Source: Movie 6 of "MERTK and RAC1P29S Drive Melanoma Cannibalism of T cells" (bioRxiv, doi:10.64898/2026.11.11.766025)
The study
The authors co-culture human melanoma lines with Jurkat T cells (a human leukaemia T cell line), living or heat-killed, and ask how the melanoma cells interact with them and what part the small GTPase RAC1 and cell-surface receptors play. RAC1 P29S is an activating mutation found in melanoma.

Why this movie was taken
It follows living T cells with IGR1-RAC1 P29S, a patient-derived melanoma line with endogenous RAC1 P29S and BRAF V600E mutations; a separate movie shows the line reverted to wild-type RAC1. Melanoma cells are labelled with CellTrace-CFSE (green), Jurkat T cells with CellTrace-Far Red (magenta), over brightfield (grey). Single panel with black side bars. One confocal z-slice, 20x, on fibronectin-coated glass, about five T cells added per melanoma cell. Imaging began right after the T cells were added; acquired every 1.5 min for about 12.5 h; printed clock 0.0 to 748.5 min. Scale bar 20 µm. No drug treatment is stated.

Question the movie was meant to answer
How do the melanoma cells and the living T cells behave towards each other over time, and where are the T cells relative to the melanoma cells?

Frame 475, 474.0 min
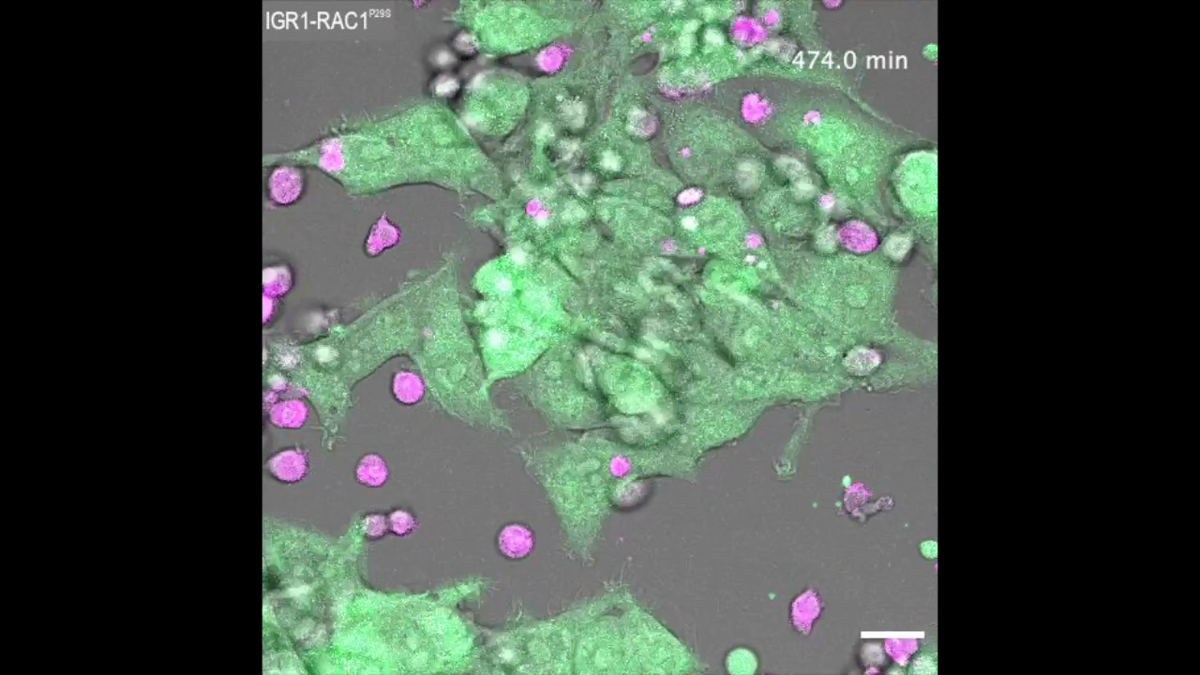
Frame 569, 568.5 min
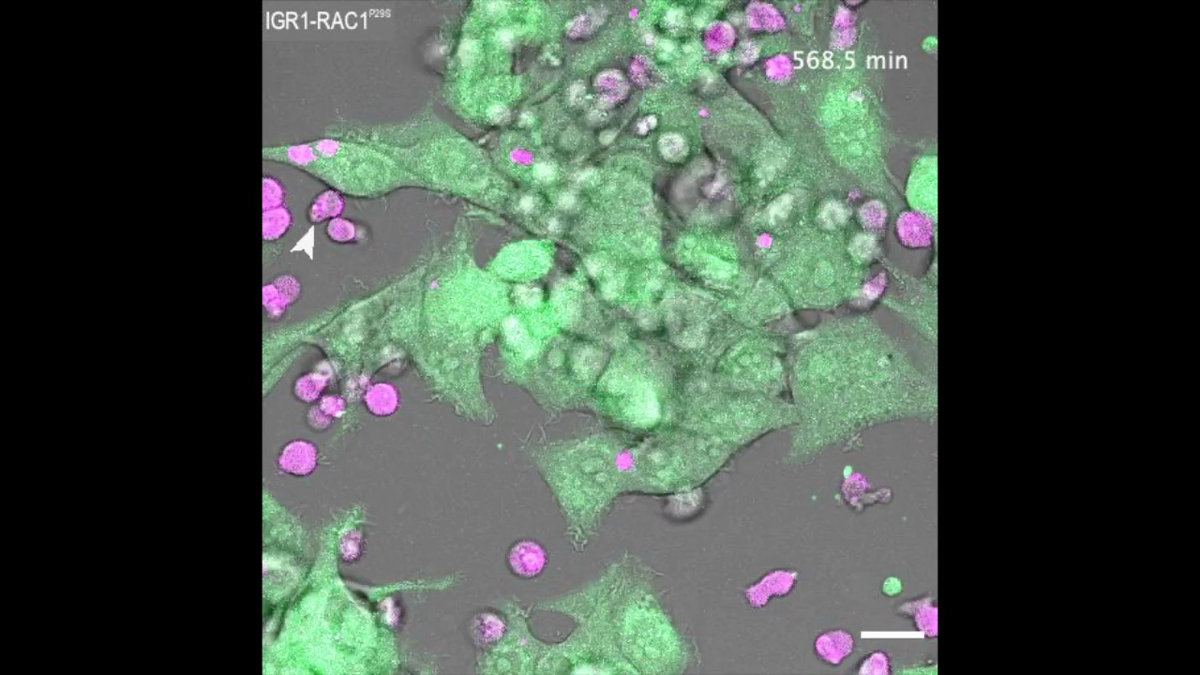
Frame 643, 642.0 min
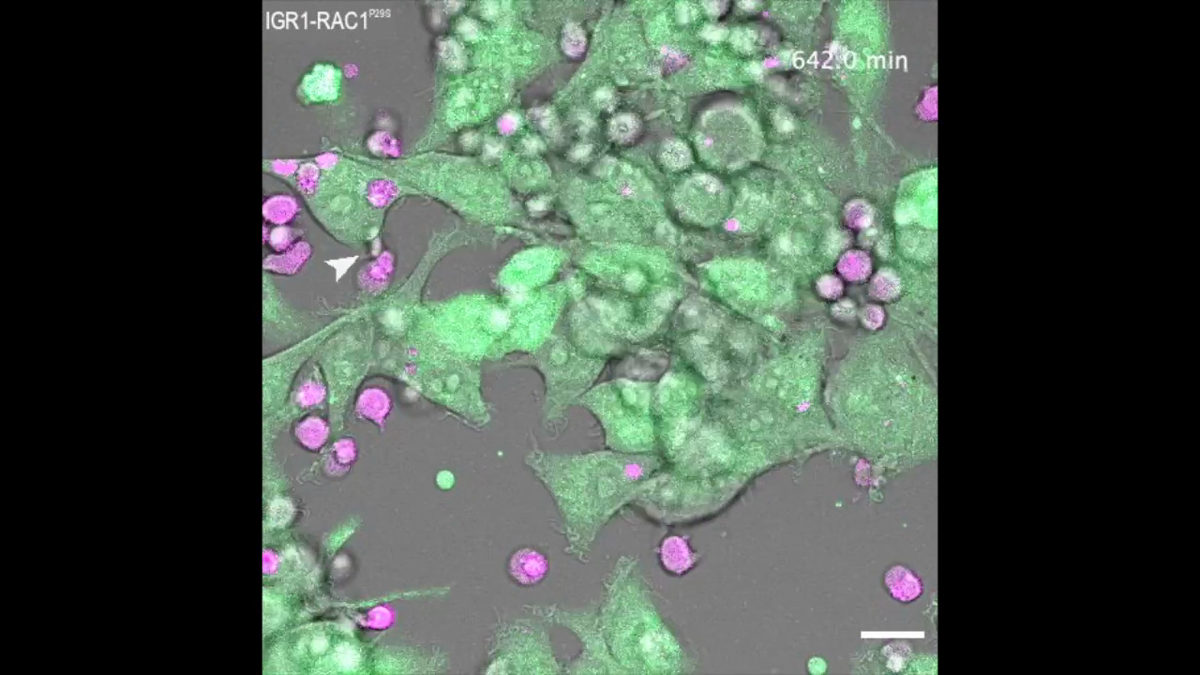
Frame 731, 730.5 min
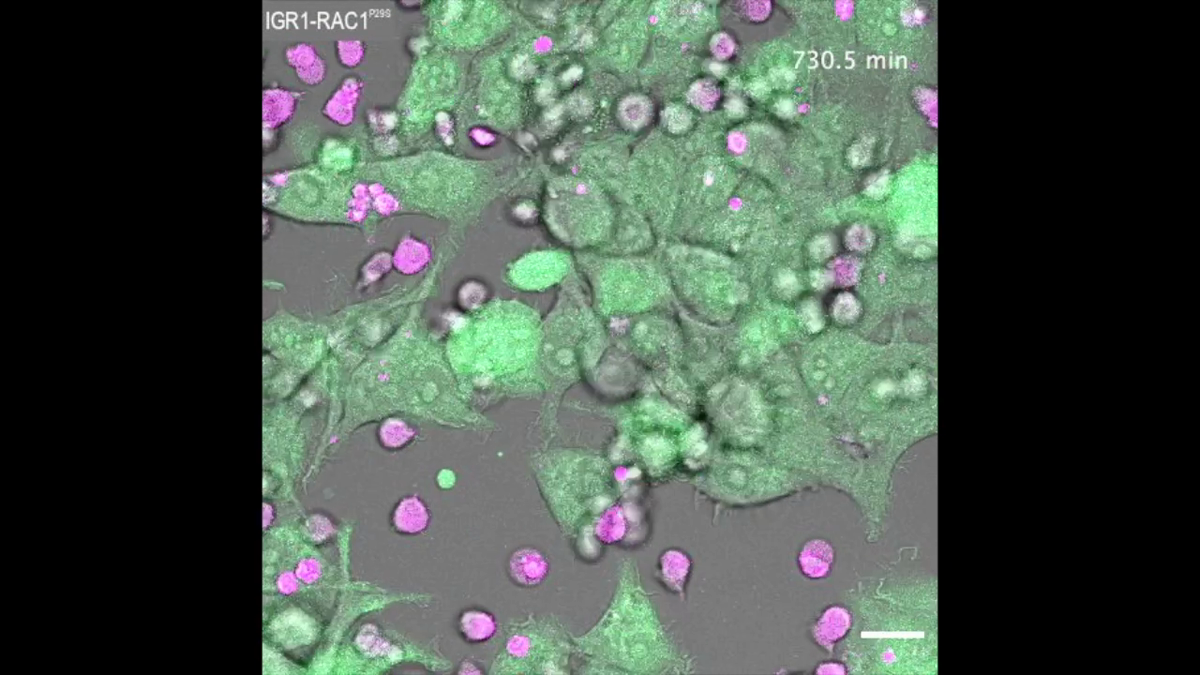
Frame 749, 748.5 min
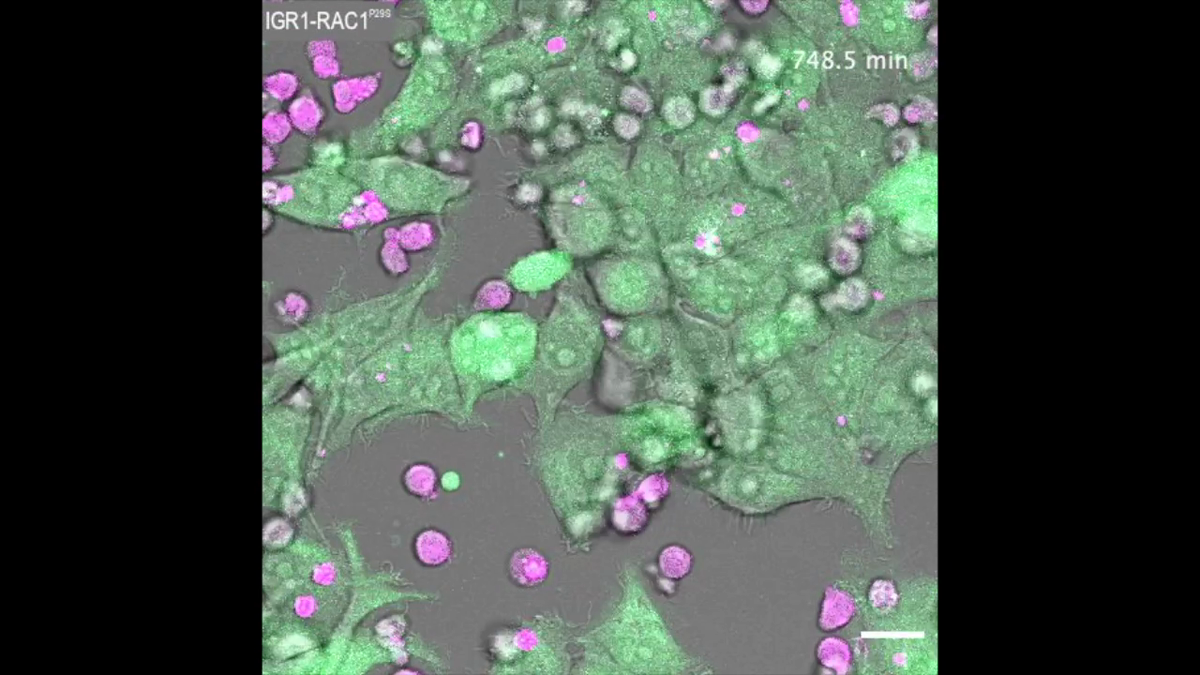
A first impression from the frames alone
A melanoma cell reaches out with a narrow protrusion, holds a T cell at its tip and draws it inside the outline within about 15 min. Seen: at about 568 min the arrowed T cell is outside. By 576 min a finger of CFSE-labelled cytoplasm ends on it and the T cell is dim, small and dark-rimmed. By about 586 to 598 min it is a bright body inside the outline. The loss and return of Far Red signal may mean the T cell was lifted out of the slice during capture. Inference: a reach-and-retract mechanism driven by melanoma actin, possibly different from a close-fitting phagocytic cup and from a T cell invading by itself. Non-immune tumour cells capturing a T cell this way would be unusual. Full enclosure and the T cell's viability at contact are not proven.

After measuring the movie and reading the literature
Melanoma finger holds a T cell, then engulfs
In one event, a melanoma cell stays joined to a T cell by a short, broad finger for about ten minutes and T cell material then appears inside it within about three minutes; the authors already show this same event and call the behaviour reaching phagocytosis.

The tests that would settle this event were not available: there is no z-stack, outside label, viability dye or actin marker. What follows rests on one event in one slice.

At the upper left of Movie 6 a melanoma cell holds a T cell on a finger of cytoplasm, and T cell material is later inside its outline. The first reader saw this correctly in outline. It is also the event the authors chose for Fig. 2G and enlarged as Movie 8, so it is not a new find. Of three arrowed events I examined in Movie 6, only this one shows finger, hold and entry; one is a stalk with uptake of pieces from a blebbing cluster, one a squeeze and split. None of five other movies adds an independent case; Movie 8 is a copy.

The T cell first touches the melanoma edge. It then stands off, joined by a CFSE-positive strip about 6-8 um long and 4-5 um wide, broad rather than narrow. For about ten minutes it stays at a similar distance, while the melanoma margin comes roughly 4-6 um out along the strip, measured noisily. Between about 19 and 22 min a Far Red body is about 8 um further in. 'Draws it inside' can describe only that last step.

That step is the weakest. In-slice Far Red drops to 3% and returns at 56%; at f22 there are two lobes, one still outside; other T cells pass close by. A whole cell, a large bite, or a different T cell all remain possible. The CFSE ring afterwards is 0.39-0.68, dipping to 0.32 when merged with an outside body, against 0.48-0.66 for an older internal body. Most outside objects are below 0.25, but some reach 0.35 and merged clusters 0.45. Enclosure is favoured, not proven.

Phagocytosis driven by the melanoma cell is the best reading. Whether the finger reached out or was drawn out by the T cell is untested, as is the source of force. I saw no such event in sampled wild-type frames, but that sampling cannot show absence.

The paper names the behaviour 'reaching phagocytosis' and ties it to RAC1 and Arp2/3, not ROCK or myosin II; it shows wrapping of dead targets in Fig. 1K and counts engulfment in Figs 2I-K and S3. Live T cells taken in by non-immune cells with lamellipodia are known from hepatocytes. What is left is the order of steps in one event.

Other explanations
Readings overlap, so they do not sum to 100.
1. The moving T cell draws out a tether or strip after contact, and the melanoma margin later spreads along it. For: contact precedes strip; T cell elongated. Against: strip 4-5 um broad and margin follows it. About 35% for the start of the finger.
2. Only part of the T cell was taken. For: 56% signal, two lobes at f22, fragment uptake seen in 1 of 3 arrowed Movie 6 events for certain and in Movie 9. Against: no remnant can be followed; one slice does not conserve volume. About 30%.
3. T cell above or below the melanoma cell, or a different T cell after the focus gap. For: left focus; neighbours pass. Against: CFSE ring, long stay in the same slice. About 12%.
4. T cell invades by itself (emperipolesis). For: motile T cells. Against: melanoma link and margin advance; but T cell actin was not tested. About 10%.
5. Display or splice artefact: under 2%, seen in both movies.

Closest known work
Source preprint 10.64898/2026.11.11.766025 (read in passages): same event, same reading.
Nearest other paper opened, PMC7057271 (passages): hepatocyte or hepatoma enclysis of live CD4 T cells. Same: non-immune cell takes in live T cell with lamellipodia in time-lapse, with z-stack enclosure and viability tests. Differs: cell type, blebbistatin-sensitive, no held finger described in the passages read.
PMC13079925 (opened, passages): hyperactive Rac border cells, protrusions and larger bites; fly tissue, partial uptake.
PMC9632905 (opened, passages): senescent tumour cells engulf neighbours with predator actin at the prey; other prey, no held finger in passages returned.
PMC10453162 (opened, passages): melanoma uptake of heat-killed cells, fixed; cites Lugini 2006 on live lymphocytes (not opened).
PMC6032007, PMC3824662, PMC8534218 (search openings only): filopodial target capture in phagocytosis; immune cells inside tumour cells.
Left as new: at most the order of steps in one event.

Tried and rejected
Whole-cell uptake by Far Red conservation: fails, slice loses the target. Precise margin track: tried twice, noisy, and biased once the body is inside. Ring test as proof of enclosure: overlaps at the low end. Ring count as a genotype test: false positives at time 0. Repeat search: early arrowed event is a squeeze and split; Movies 5, 9, 10 show other modes; WT frames 561-621 showed none. The first reader's span to frame 643 joins two events; the capture is over by about frame 587. The 24 px Movie 6 scale bar in a check was a thresholding error (replaced).

